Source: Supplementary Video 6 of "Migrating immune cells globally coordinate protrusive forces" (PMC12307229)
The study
The authors film mature mouse dendritic cells, grown from immortalized blood progenitors, migrating in confined spaces, and ask how the cells deal mechanically with their surroundings.

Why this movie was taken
Cells crawl between a coverslip and a layer of agarose, towards the chemokine CCL19. Red fluorescent beads (nominally 1 µm) embedded in the agarose report its local movement. LifeAct-eGFP marks actin (black on a light background; the on-screen label is white) and Hoechst marks the nucleus (blue). After a title card there are four parts in sequence: an intact cell from above; the same cell in lateral projection; an enucleated cell (nucleus removed by centrifugation with cytochalasin B, then washed) from above; that cell in lateral projection. Spinning-disc confocal z-stacks, 0.1 µm steps; the methods give one every 30 s for about 20 min. A clock in minutes is printed. Scale bar 2 µm in the lateral views. The agarose concentration is not stated for this movie.

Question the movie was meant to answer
Do beads move when a cell passes beneath them, which parts of the cell are there at the time, and is a nucleus needed?

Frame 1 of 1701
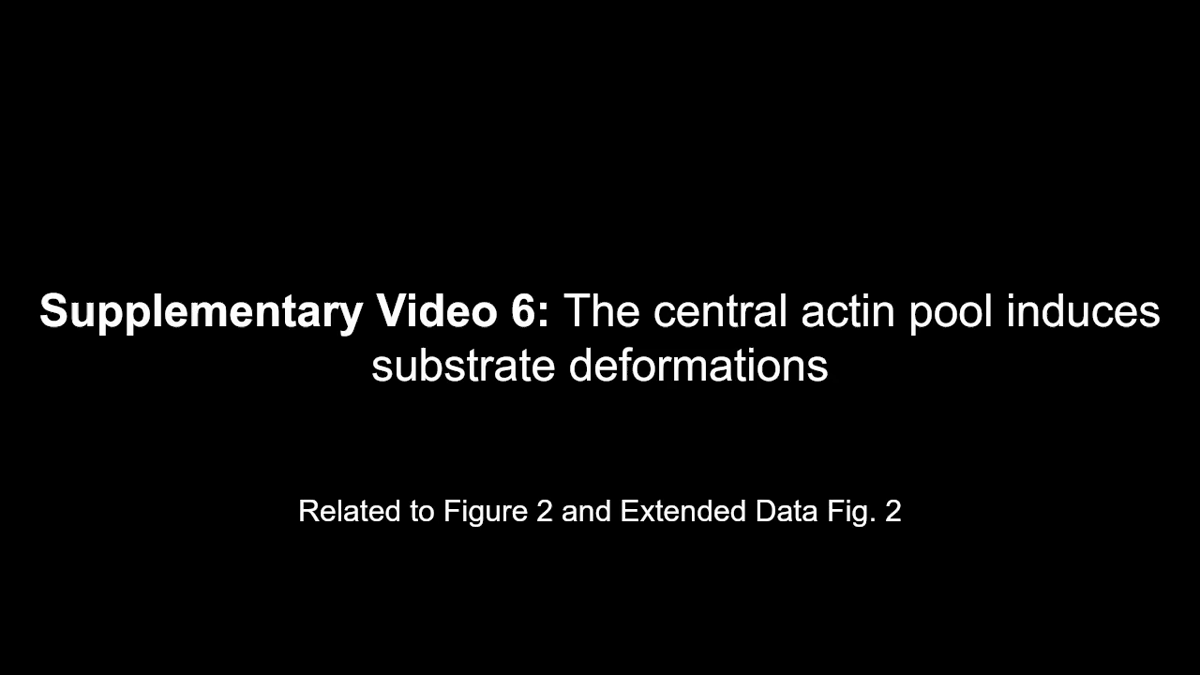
A mature dendritic cell squeezed between coverslip and agarose must make its own room. Sensing CCL19 through its receptor CCR7, such a cell polarizes and crawls up the gradient. Arp2/3-driven actin polymerization extends a thin lamellipodium at the front, while myosin II contracts the cortex and retracts the rear. In confined leukocytes generally, actin flow coupled to the surroundings by friction or adhesion is enough for propulsion, but the gel overhead must still be lifted. Two structures could bear that load: the nucleus, the bulkiest and stiffest organelle, or actin in the cell body, which in other confined leukocytes polymerizes against the compressing surface and pushes outward.

Beads in the agarose will report where the gel yields, LifeAct which actin lies beneath, and Hoechst where the nucleus is. If beads move before the nucleus arrives, or above an enucleated cell, the nucleus is not required; the enucleated cell is the stronger test, though it has also lost volume and been exposed to cytochalasin, an actin drug, before washout.

No cell is visible yet: this frame is a title card, and its statement that a central actin pool deforms the substrate is the authors' conclusion, which the coming frames have to support.

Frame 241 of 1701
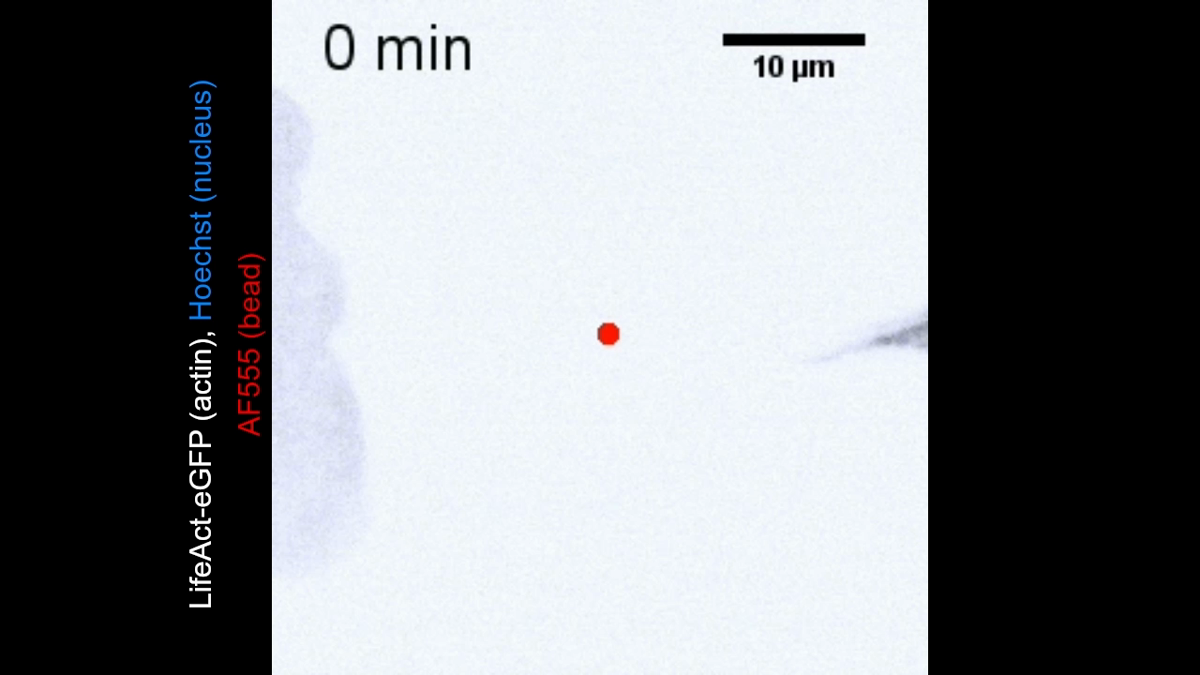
The dendritic cell enters the recording with a thin, broad front, while its body and any nucleus are still out of view. The faint LifeAct signal and scalloped outline fit a lamellipodium: a flat sheet containing little actin per area, with lobes that probably advance semi-independently as Arp2/3 branching is locally stronger or weaker. In other leukocytes under agarose, such sheets slide into the gap before the bulky body has to be accommodated.

The single bead lies in cell-free agarose, roughly 17 µm from the nearest lobe, so its position now is the unloaded reference for the gel. On the opposite side, a tapered, denser LifeAct process belongs to what is probably a second cell. It could be the contracted rear of a cell moving away, though one time point cannot show its direction.

At 0 min there is no motion to judge. The test is whether the bead shifts under this thin front, or only when denser actin or the nucleus arrives.

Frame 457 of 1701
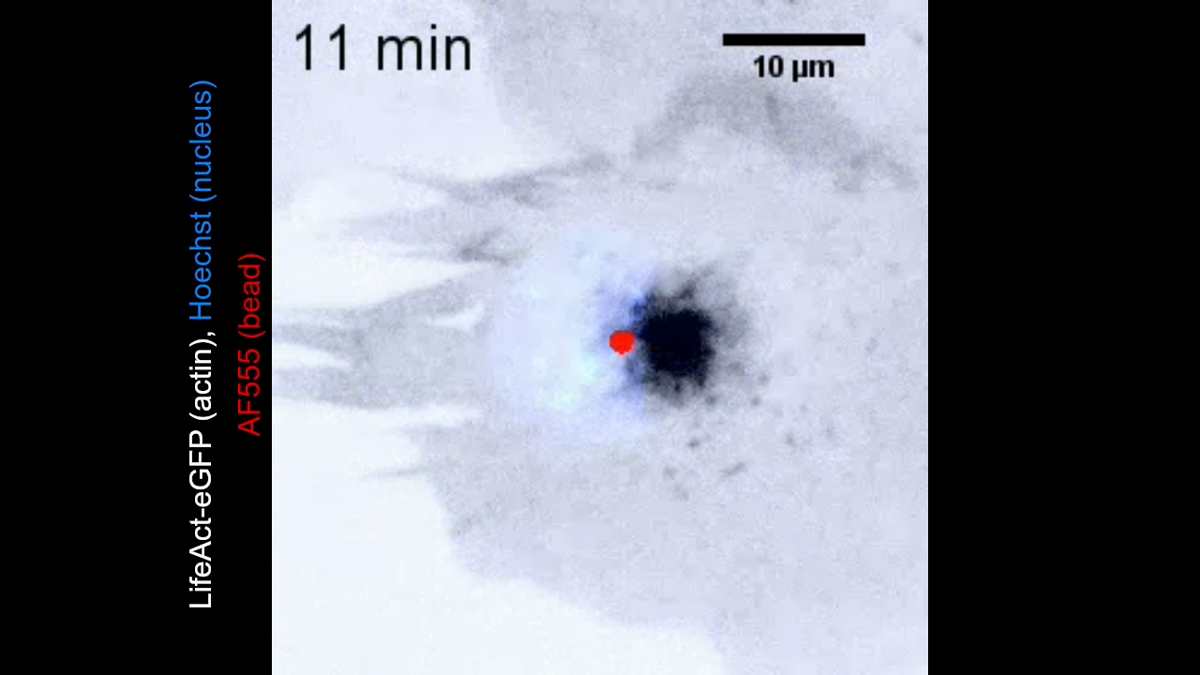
The dendritic cell sends its parts under the bead in order: lamellipodium first, then a dense central actin pool, then the nucleus. A thin front lobe already lies beneath the bead by 5 min. The pool, roughly 6 µm across and leading the nucleus, travels about 5-6 µm/min and passes the bead between 9 and 11 min. The bead now sits above the junction between pool and nucleus.

The bead moves little under the lamellipodium, then shifts forward to a total of about 1 µm. Most of that shift precedes the nucleus, favouring actin as the load bearer, although a nearby nucleus could also push through cytoplasm, and one bead cannot exclude drift. Vertical lifting is not readable from above, and the bead's absence at 3 min is probably a detection gap.

The pool and scattered LifeAct puncta are probably branched actin pushing against the gel, as WASp-dependent foci do in other compressed leukocytes. Tapered strands mark the retracting rear. The earlier second process vanished by 1 min, consistent with a departing cell's rear.

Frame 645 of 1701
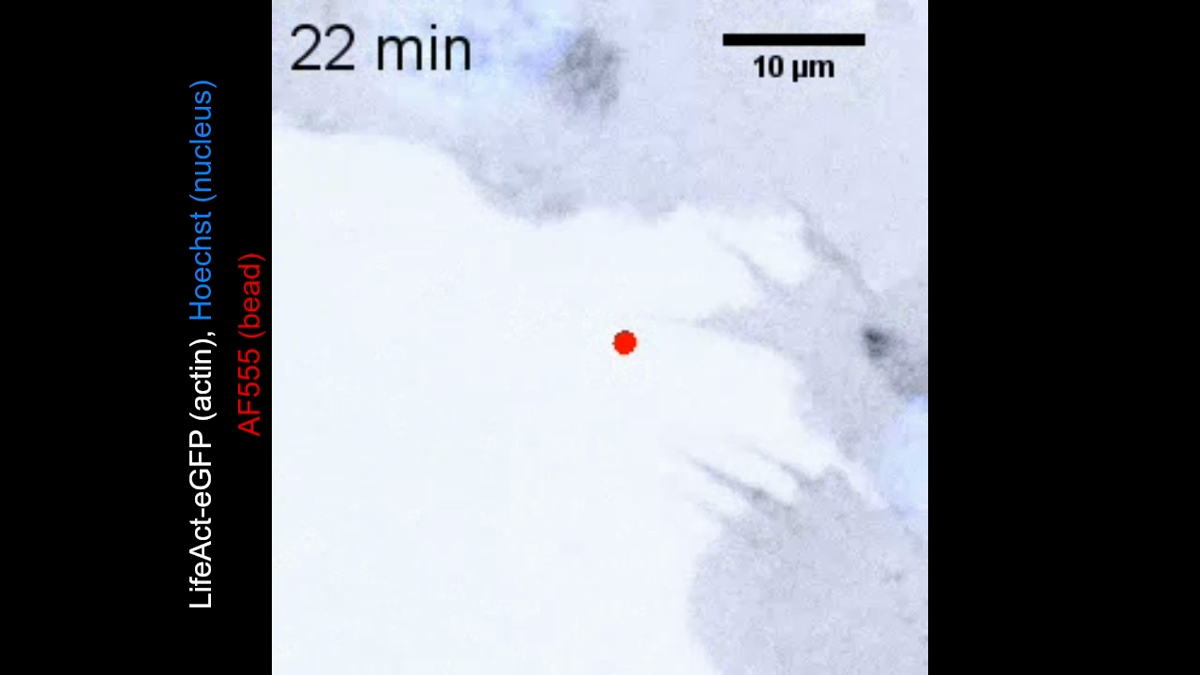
The dendritic cell finishes passing and draws its rear forward, but the agarose shows no clear recoil. The bead stays within about 0.4 µm of its 11-min position as the nucleus passes (around 13 min) and lies over cell-free space from about 15 min. The nucleus therefore adds little sideways displacement. Because the earlier 1 µm shift persists after unloading, it was either lasting gel deformation or drift, so it favours actin less than I suggested. Vertical lifting remains untested until the side view.

The actin pool keeps leading the nucleus at 3-4 µm/min until it leaves the field. Tapered strands left by the retracting rear probably mark residual attachments under myosin II tension. After about 18 min the rear hardly advances, while a small LifeAct focus stays fixed from 16 to 22 min and fades as the nucleus slides past it, perhaps a disassembling substrate-coupled patch.

A second cell travelling the same way also carries denser actin ahead of its nucleus, suggesting this arrangement recurs. One of its thin lobes swells toward the bead by about 20 min and withdraws by 21 min; the bead stays just outside it and does not shift.

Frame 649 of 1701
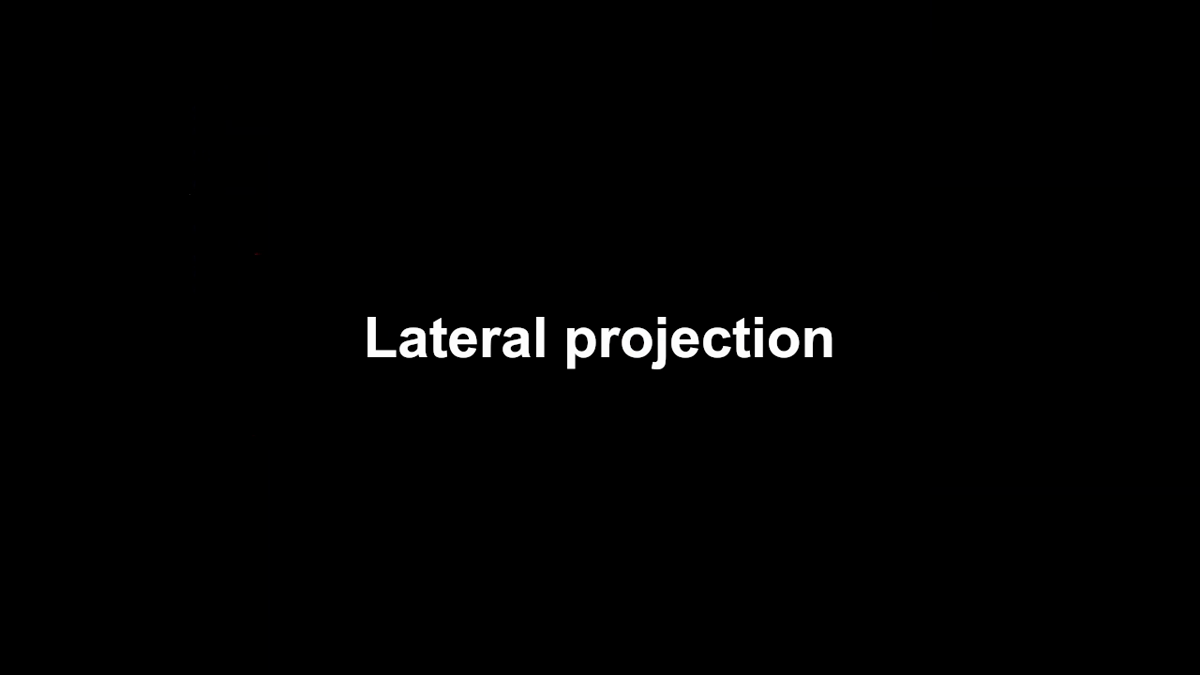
The dendritic cell shows nothing new here: a title card announces the same passage in lateral projection, the view that can show whether the cell lifts the gel.

The view from above already sets the timing. If the central actin pool pushes the agarose upward, the bead should start to rise around 9-11 min, before the nucleus arrives. If the nucleus carries most of the load, the rise should peak near 13 min. A gel that deforms elastically should let the bead sink once the cell has cleared it, from about 15 min, whereas lasting deformation or focus drift would leave it displaced. Because pool and nucleus follow each other closely, an early rise could still include pressure passed forward through the cytoplasm by the nucleus, so the enucleated cell remains the decisive comparison.

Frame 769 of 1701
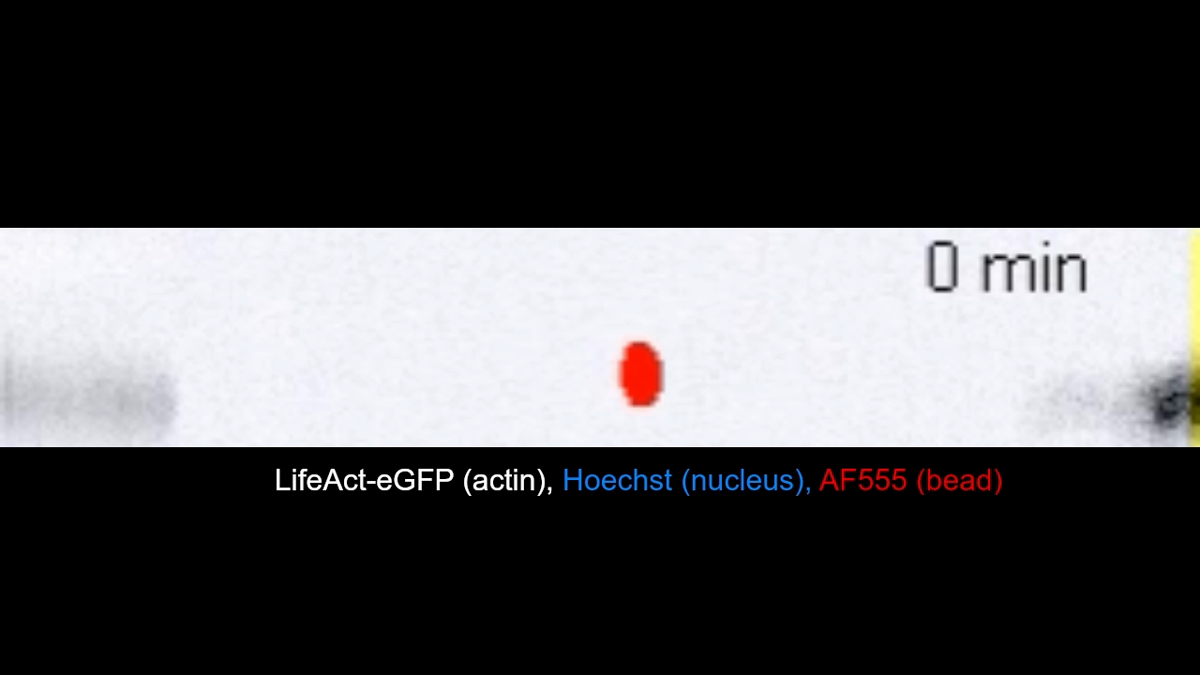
The dendritic cell starts this replay with only its lamellipodium in view, now seen edge-on as a low, faint LifeAct band near the coverslip. No Hoechst signal or dense actin pool has arrived. The band looks about as thick as the bead is tall or thicker, but lamellipodia are usually only a few hundred nanometres thick, so axial blur, which also stretches the bead vertically, probably accounts for much of that.

The bead's centre sits near the upper edge of the actin band, about 1 µm above its middle, so it probably lies close to the underside of the agarose, where even a small lift should register. With cell-free space beneath it, this height is the unloaded reference. On the far side, the denser LifeAct process is the presumed rear of the departing cell, which might already have deformed the gel along this path.

One time point shows no movement; the test is whether the bead rises under the lamellipodium, the pool or the nucleus.

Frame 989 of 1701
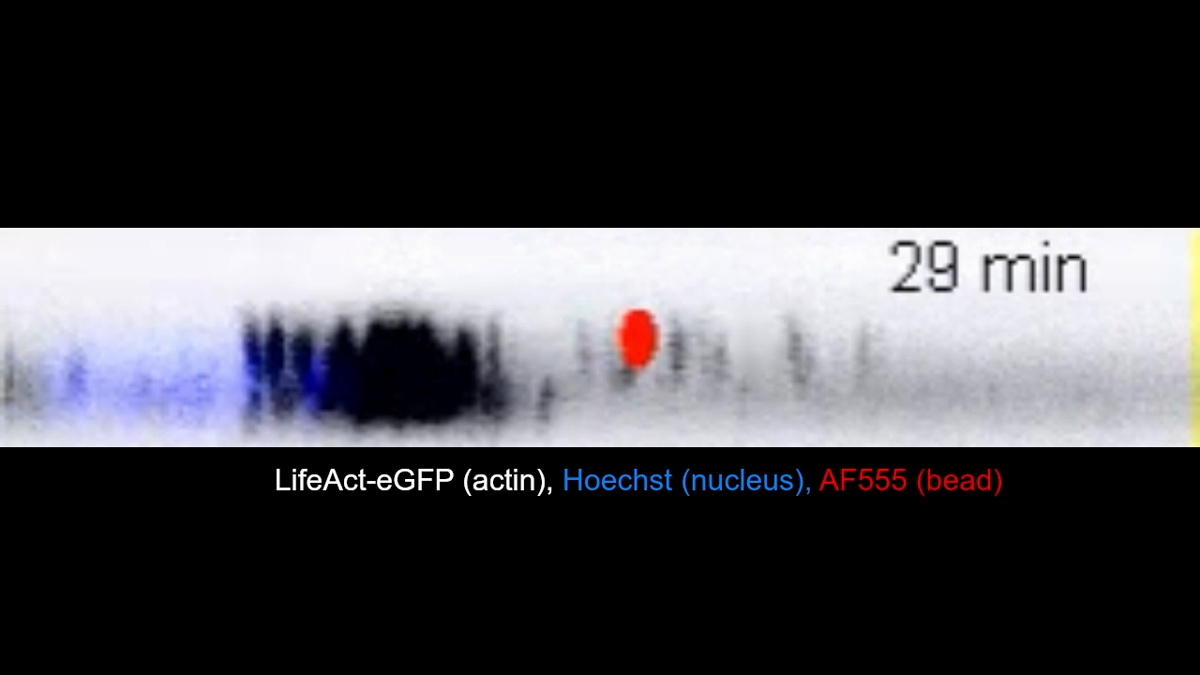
The dendritic cell lifts the agarose before its nucleus arrives, slightly under the thin front and mostly once actin puncta reach the bead. The bead keeps its height at 9 min as the front reaches it. By 14-19 min, above lamellipodium alone, it has risen at most about 0.3 µm. As puncta close in, the lift grows to roughly 0.7 µm by 24 min and 0.9 µm by 29 min, measured from the cell's lower boundary. The main actin pool is then still about 5 µm behind, and the nucleus farther back. A brief extra jump at 26-28 min is shared by the whole cell layer, so it is axial drift rather than loading.

The puncta travel ahead of the pool, flank the bead during the later rise and lie in the upper cell, facing the gel. They are probably branched-actin foci pushing upward, although the tall pool could also lift the gel at a distance by bending it.

The side-view clock runs about three times faster than the clock from above for the same recorded stacks: 29 min here is between 9 and 10 min there, and the pool sits at the same distance from the bead. The two views therefore agree, although absolute speeds depend on which clock is right.

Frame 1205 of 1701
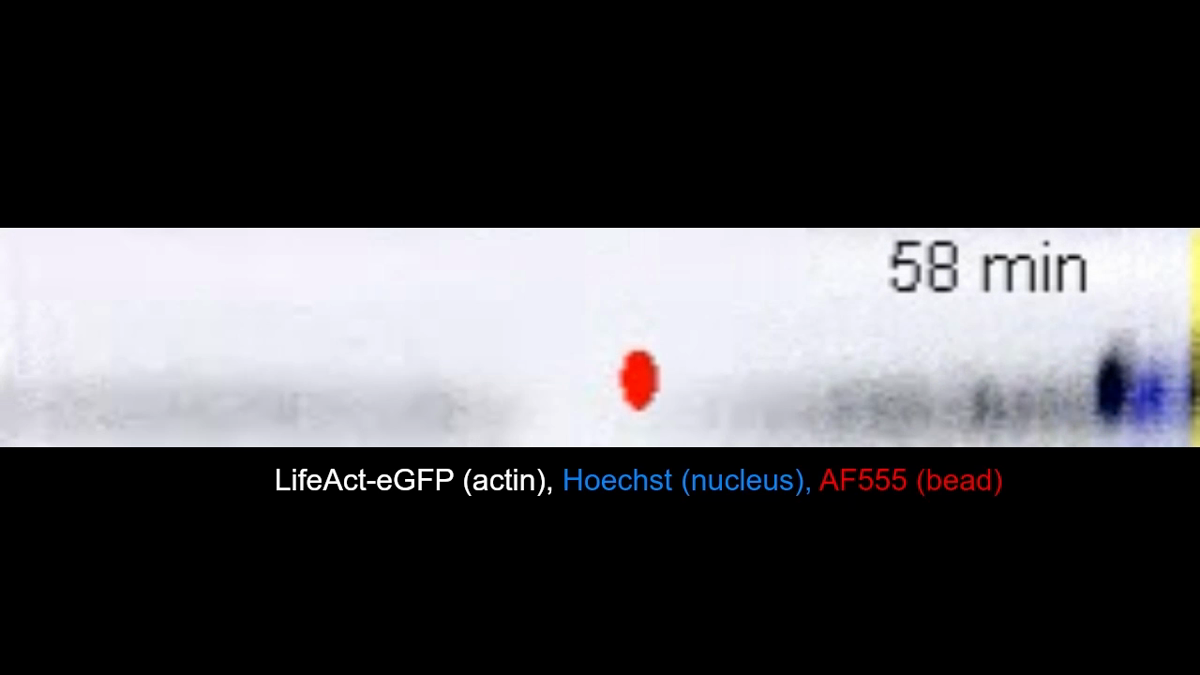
The dendritic cell completes the lift as its actin pool passes, then lets the gel down as its thin rear follows. The bead's apparent height barely changes between 29 and 34 min, but the cell's lower boundary sinks meanwhile, a drift shared by the whole layer. Measured from that boundary, the lift grows from about 0.9 to 1.4 µm and peaks at 34-35 min over the pool. Most of the rise, about two-thirds, thus preceded the pool's arrival, and the pool accounts for the rest.

The nucleus (38-43 min) adds no clear lift and looks lower than the pool, fitting a space that actin has already opened. It may still help hold the gel up, though slow gel relaxation could do the same. The bead falls fastest between 43 and 48 min, once the nucleus has moved on and only faint LifeAct remains below.

The fall shows at least partly elastic vertical deformation, so the missing sideways recoil I noted from above need not mean lasting deformation. The bead ends slightly below its starting height, but the cell layer sinks too, so drift supplies much of the apparent return and complete recovery is not shown. A dense LifeAct focus stays nearly fixed while the nucleus slides past, matching the focus seen from above, and another thin front approaches the bead from behind.

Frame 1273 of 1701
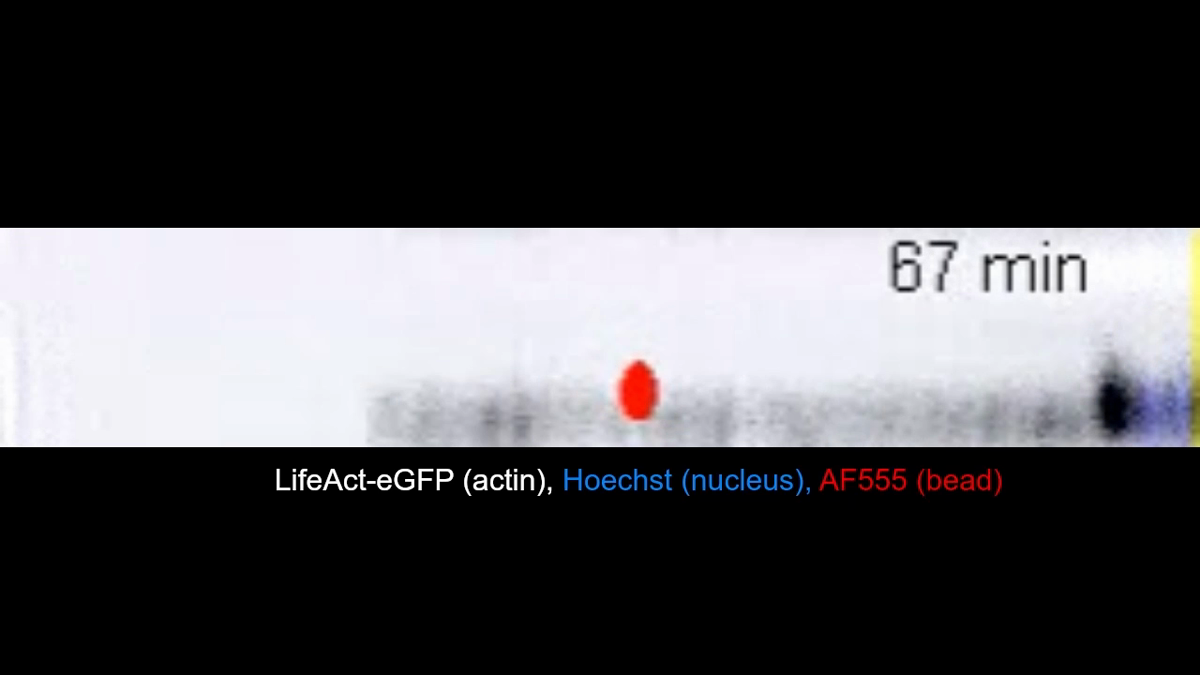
The first dendritic cell's rear lingers near the edge of the view while a neighbour's thin lobe comes and goes beside the bead. The same stacks from above (19-22 min there) identify the parts. The tall LifeAct focus is the patch that stayed fixed while the first cell's nucleus slid past, and that nucleus now lies ahead of it. It holds its place within about 0.3 µm while the nucleus goes on leaving, so it is not a pool leading the nucleus; it is probably a patch coupled to the substrate or caught in the stalled rear.

By 61 min thin LifeAct signal seems to span the gap beneath the bead. This is two cells stacked in projection, the neighbour's lobe on one side and the first cell's rear strands on the other; from above, the bead remains over cell-free gel. Between 60 and 67 min the lobe's trailing end moves about 12 µm in the direction of travel as the neighbour withdraws the lobe and slides forward, probably by contraction outpacing protrusion at that margin.

The bead does not rise, but no sheet loads it here, so this interval says nothing about whether a lamellipodium can lift the gel. Its drop of about 0.5 µm from 61 to 67 min is shared by the thin band, indicating axial drift rather than gel relaxation.

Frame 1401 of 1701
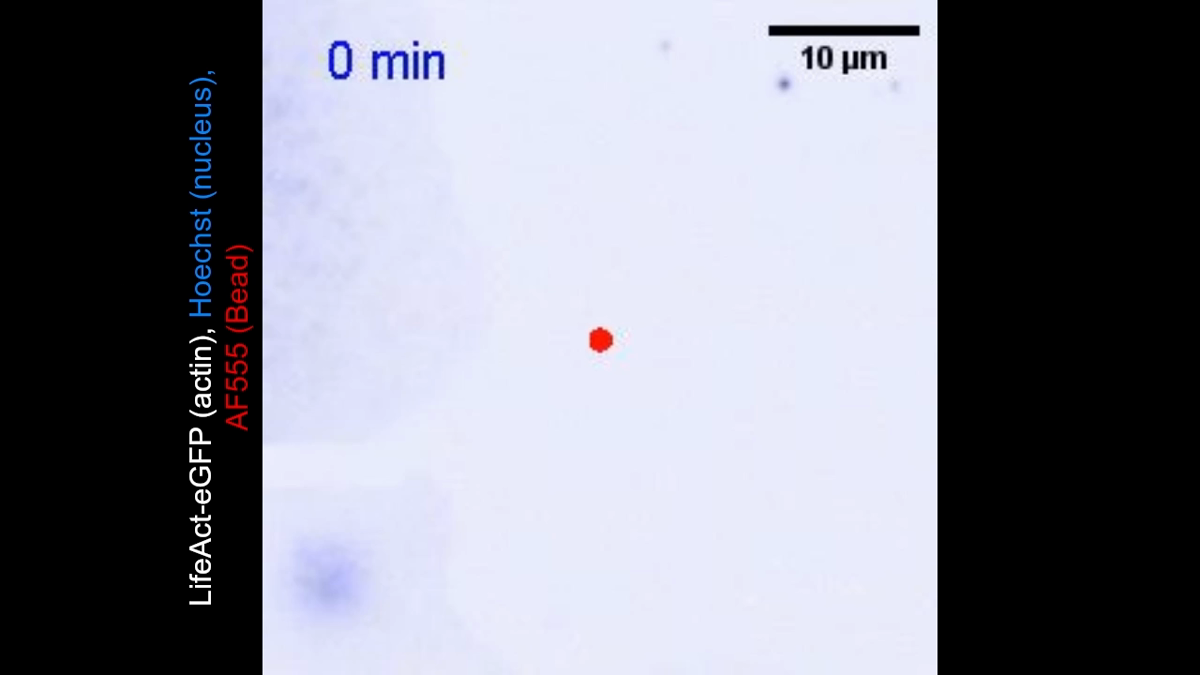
The presumed enucleated dendritic cell spreads a broad, thin front under the agarose, so it can still build or at least maintain a sheet after cytochalasin washout. The drug blocks filament ends reversibly, and branched actin probably reassembled once it was gone. No nucleus is needed in principle for local actin assembly, although only the front is in view, so the absence of a nucleus cannot be checked yet.

A neighbouring sheet, separated by a narrow gap, holds a diffuse body about 5 µm wide. Because Hoechst and LifeAct are hard to tell apart against this tinted background, it could be a blurred nucleus in a cell that escaped enucleation, or an out-of-focus actin pool. If it is a nucleus, that cell is no test.

The bead lies in cell-free agarose roughly 7-8 µm ahead of the nearest front, giving the unloaded reference. The test now is whether a dense actin pool forms without a nucleus and moves the bead as it passes.

